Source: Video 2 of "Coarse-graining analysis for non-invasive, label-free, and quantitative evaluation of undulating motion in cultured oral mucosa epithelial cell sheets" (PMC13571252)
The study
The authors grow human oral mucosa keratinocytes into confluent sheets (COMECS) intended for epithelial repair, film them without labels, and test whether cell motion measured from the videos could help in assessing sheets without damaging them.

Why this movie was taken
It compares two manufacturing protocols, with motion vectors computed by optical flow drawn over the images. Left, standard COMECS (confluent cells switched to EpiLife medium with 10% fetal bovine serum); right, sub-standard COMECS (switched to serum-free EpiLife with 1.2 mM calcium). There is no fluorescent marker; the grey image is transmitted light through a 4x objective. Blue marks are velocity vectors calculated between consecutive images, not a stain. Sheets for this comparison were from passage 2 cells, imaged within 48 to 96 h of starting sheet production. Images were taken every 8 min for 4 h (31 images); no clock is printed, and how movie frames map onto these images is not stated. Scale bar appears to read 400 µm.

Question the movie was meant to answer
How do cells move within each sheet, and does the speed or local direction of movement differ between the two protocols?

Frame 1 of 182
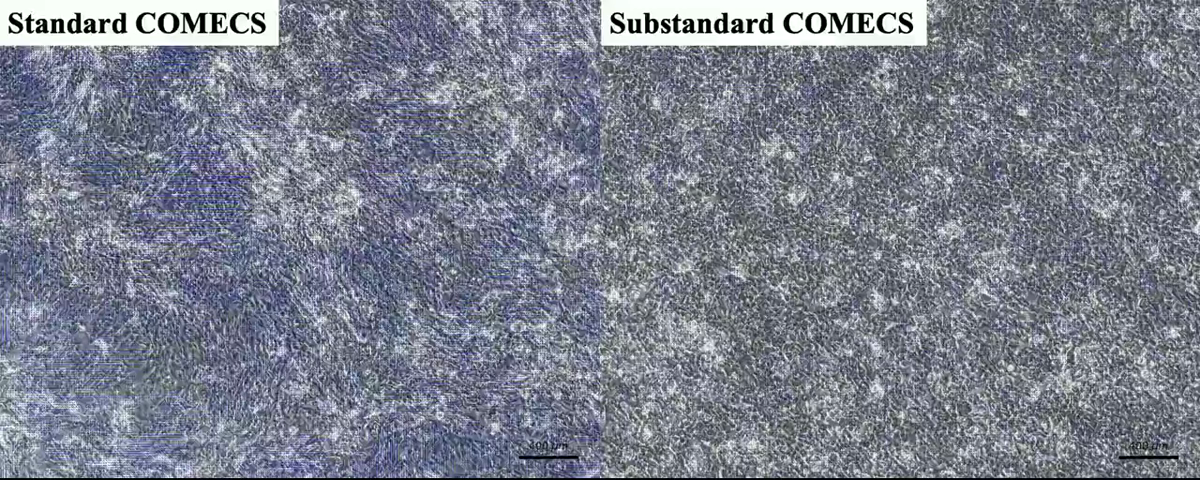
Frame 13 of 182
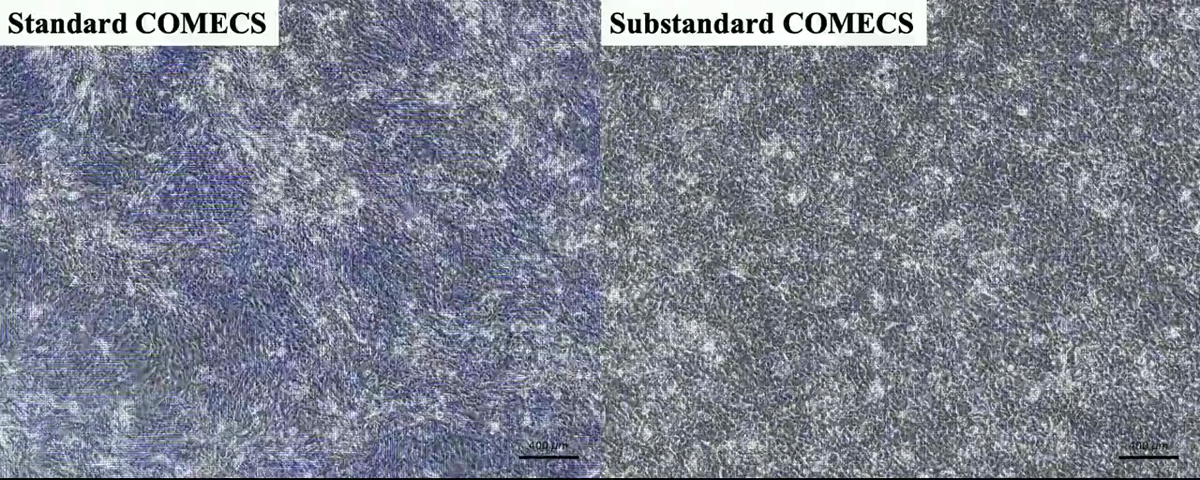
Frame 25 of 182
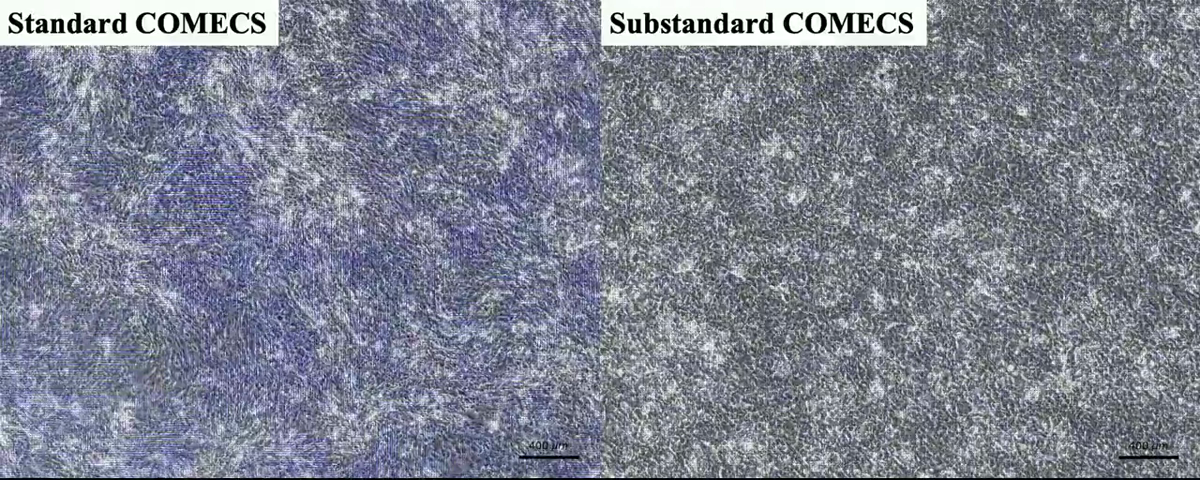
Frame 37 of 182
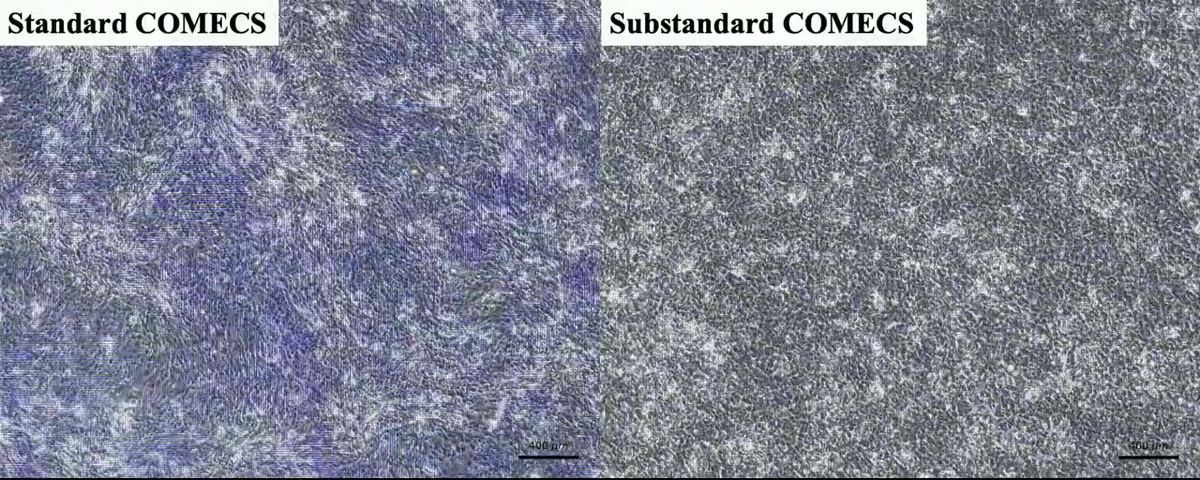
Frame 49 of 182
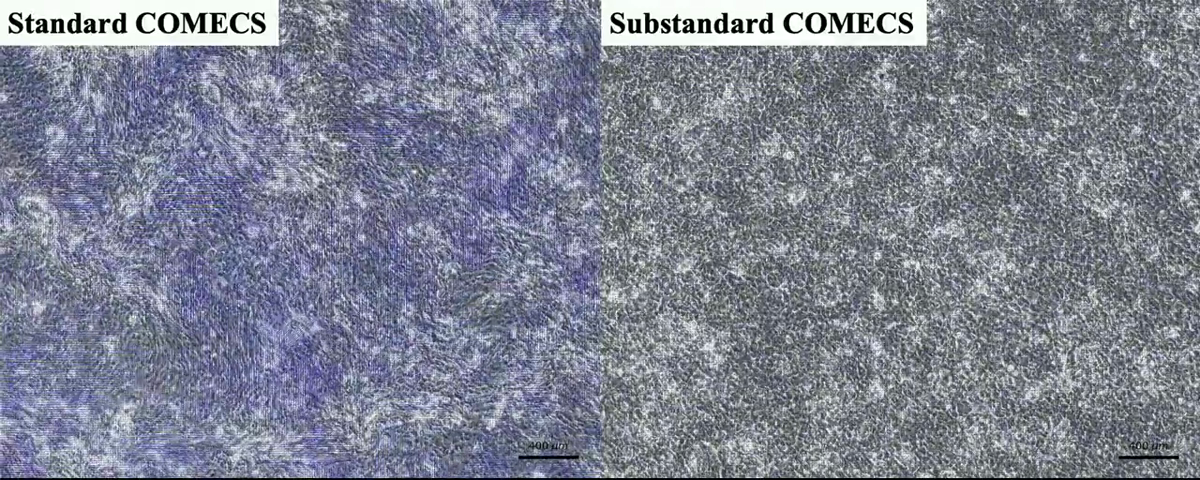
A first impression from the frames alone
Lasting sinks and sources: converging streams build bright patches while neighbouring zones darken. Seen: the bright patch near the upper outer margin grows more compact and brighter from about frame 85 to the end, and a second brightens toward the lower outer corner. A dark, smoother patch right of upper centre enlarges, clearly between about frames 88 and 176. The earlier flow measurement found that brightness gain tracks convergence (block correlation about -0.9 between divergence and brightness change) and found no such relation in the substandard sheet. Inference: these places keep collecting or losing cells for hours, so motility itself may make a confluent graft uneven, with thick or multilayered spots and thinned ones. Brightness is only a proxy for thickness or rounding. Optical flow and brightness come from the same images, so the two measures are not fully independent.

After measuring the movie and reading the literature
Streaming cells brighten where they meet, darken elsewhere
In the one filmed serum-fed sheet of mouth-lining cells, areas where cells stream together turned brighter over four hours and areas they stream away from turned darker, but whether the bright areas really hold more cells or are thicker was not measured.

What cannot be said comes first: nobody counted cells or measured thickness here, and I could not. Every texture measure of cell spacing failed a zoom control, and its sign ran against simple crowding, perhaps because bright zones are blurred or overlapping.

What can be seen is clear, in one field of one serum-fed sheet. The cells stream together at about 48 um/h, matching the paper's mean of about 51 um/h; the serum-free sheets move about eight times less in the paper's plot and more than ten times less in this movie. The movie carries painted vectors, but Video 1 is the identical field without them, so I measured there. Where streams converge the sheet brightens, where they part it darkens: 45 of 47 blocks agree and 2 do not; all 19 strongly deforming blocks agree, as do the four patches the first reader named. The correlation is about -0.9 both at fixed places and when following cells, far outside a shifted-map null. Flow and brightness come from the same images, so I tested for circularity: painting a 25% brightness pattern on a still frame gave almost no divergence, while a known deformation was recovered. The substandard half barely deforms, so its lack of a relation says nothing about coupling.

"Lasting" is half right. Sixteen of 19 strong blocks kept one sign through all three thirds of the record, though choosing blocks by their total favours that; only 23 of all 47 did. The convergence field forgets itself in about two hours, and two of the four named patches had begun to reverse by the end. Zones bright early tended to spread later (r 0.34, p 0.013, uncorrected), a hint of rebound and no more. The sheet's brightness became more uneven within the four hours after a small early dip.

My reading, inferred, is that the streams squeeze and stretch the sheet, and squeezed cells look brighter because they are taller, rounder or overlapping. Crops show flatter-looking cells appearing in the darkening zone. Whether crawling or contraction drives it is untested, as is any consequence for the graft.

The source paper analyses speed and synchrony; I found no divergence, density or thickness result in its text or Supplementary Figs S1-S3 and S5; main figures were available only as legends. The principle is known: serum-stimulated HaCaT sheets flow inward, thicken centrally and thin at the edge, then reverse. New here is the patch scale, the primary oral cells and the label-free readout, in one field. Nuclear counts and confocal thickness at mapped patches, in more fields and donors, would decide it.

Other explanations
1. Optical-flow circularity: about 3%. Against: brightness-only control gives almost no divergence.
2. Overlay or compression making the patches: about 1%. Against: present in vector-free Video 1.
3. Uneven focus, illumination or warm-up: about 5%. For: both halves brighten slowly overall. Against: patches are local, move with cells and match flow; substandard SD of log brightness change 0.024 versus 0.133.
4. Rounding, lifting or overlap where streams meet, without more basal cells per area: about 40%, as one form of the main explanation. The texture sign leans this way but is confounded by blur.
5. Local contraction pulls the sheet in (contractility as driver): about 30%, overlapping. Same kinematics; no force data.
6. Permanent structural sinks fixed in place: about 15%. For: 16 of 19 strong blocks kept sign. Against: field decorrelation, 2 of 4 named patches reversing.

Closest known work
NEAREST: PMC9371707 (opened). Serum-stimulated quiescent HaCaT keratinocyte sheets flow from well edges to centre; nuclear counts show density, and thickness inferred from density, rising at the centre (up to 10 um) and falling at the edges (3 um); elastic compression is predicted to stall the flow. Same: serum-driven flow in confluent keratinocytes goes with material gathering at sinks and thinning at sources. Differs: one well-scale sink set by confinement, labelled nuclei, cell line. Left as new: several sub-millimetre zones with no edge in view, primary oral cells, a label-free divergence-brightness relation in one field.
PMC11023523 (opened): central density build-up, later reversed migration; resembles the rebound hint, over about 40 h at well scale.
PMC6131553 (opened, keyword passages): serum/EGF-triggered collective migration; no divergence-density test in those passages.
PMC13768340 (opened, keyword passages): dispersed multilayer origins in MDCK favoured by planar density; not tied to flow convergence in those passages.
PMC8128884 (abstract opening only): optical-flow motility of oral keratinocytes.
Recalled, not verified: Peyret 2019 sheet oscillations (PMC6697349, not in the open collection); MDCK density-fluctuation papers (not found).

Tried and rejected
Texture-based cell spacing: zooming by known factors moved the measures by at most about 21% of the expected shift in a check (one even with wrong sign at some zooms) and 17-42% for the spectral centroid. Their correlations with divergence (r +0.25 to +0.70) have the sign opposite to crowding; reported as counter-evidence that is confounded by blur, not as a valid count.
Substandard sheet as a coupling test: too little divergence.
Other results against or weak: 2 of 47 blocks converge but darken; single-interval r only about -0.45; halves of the divergence field barely correlate (r 0.14); first versus last third r -0.19, p 0.08, so reversal of divergence itself is not established; mean field divergence is slightly negative, so the field gained material or shrank on net, unexplained.
Steady drift of about 0.6 px per interval in the standard half: stage or tissue unresolved; uniform drift does not affect divergence.
Frames 181-182: splice, excluded.

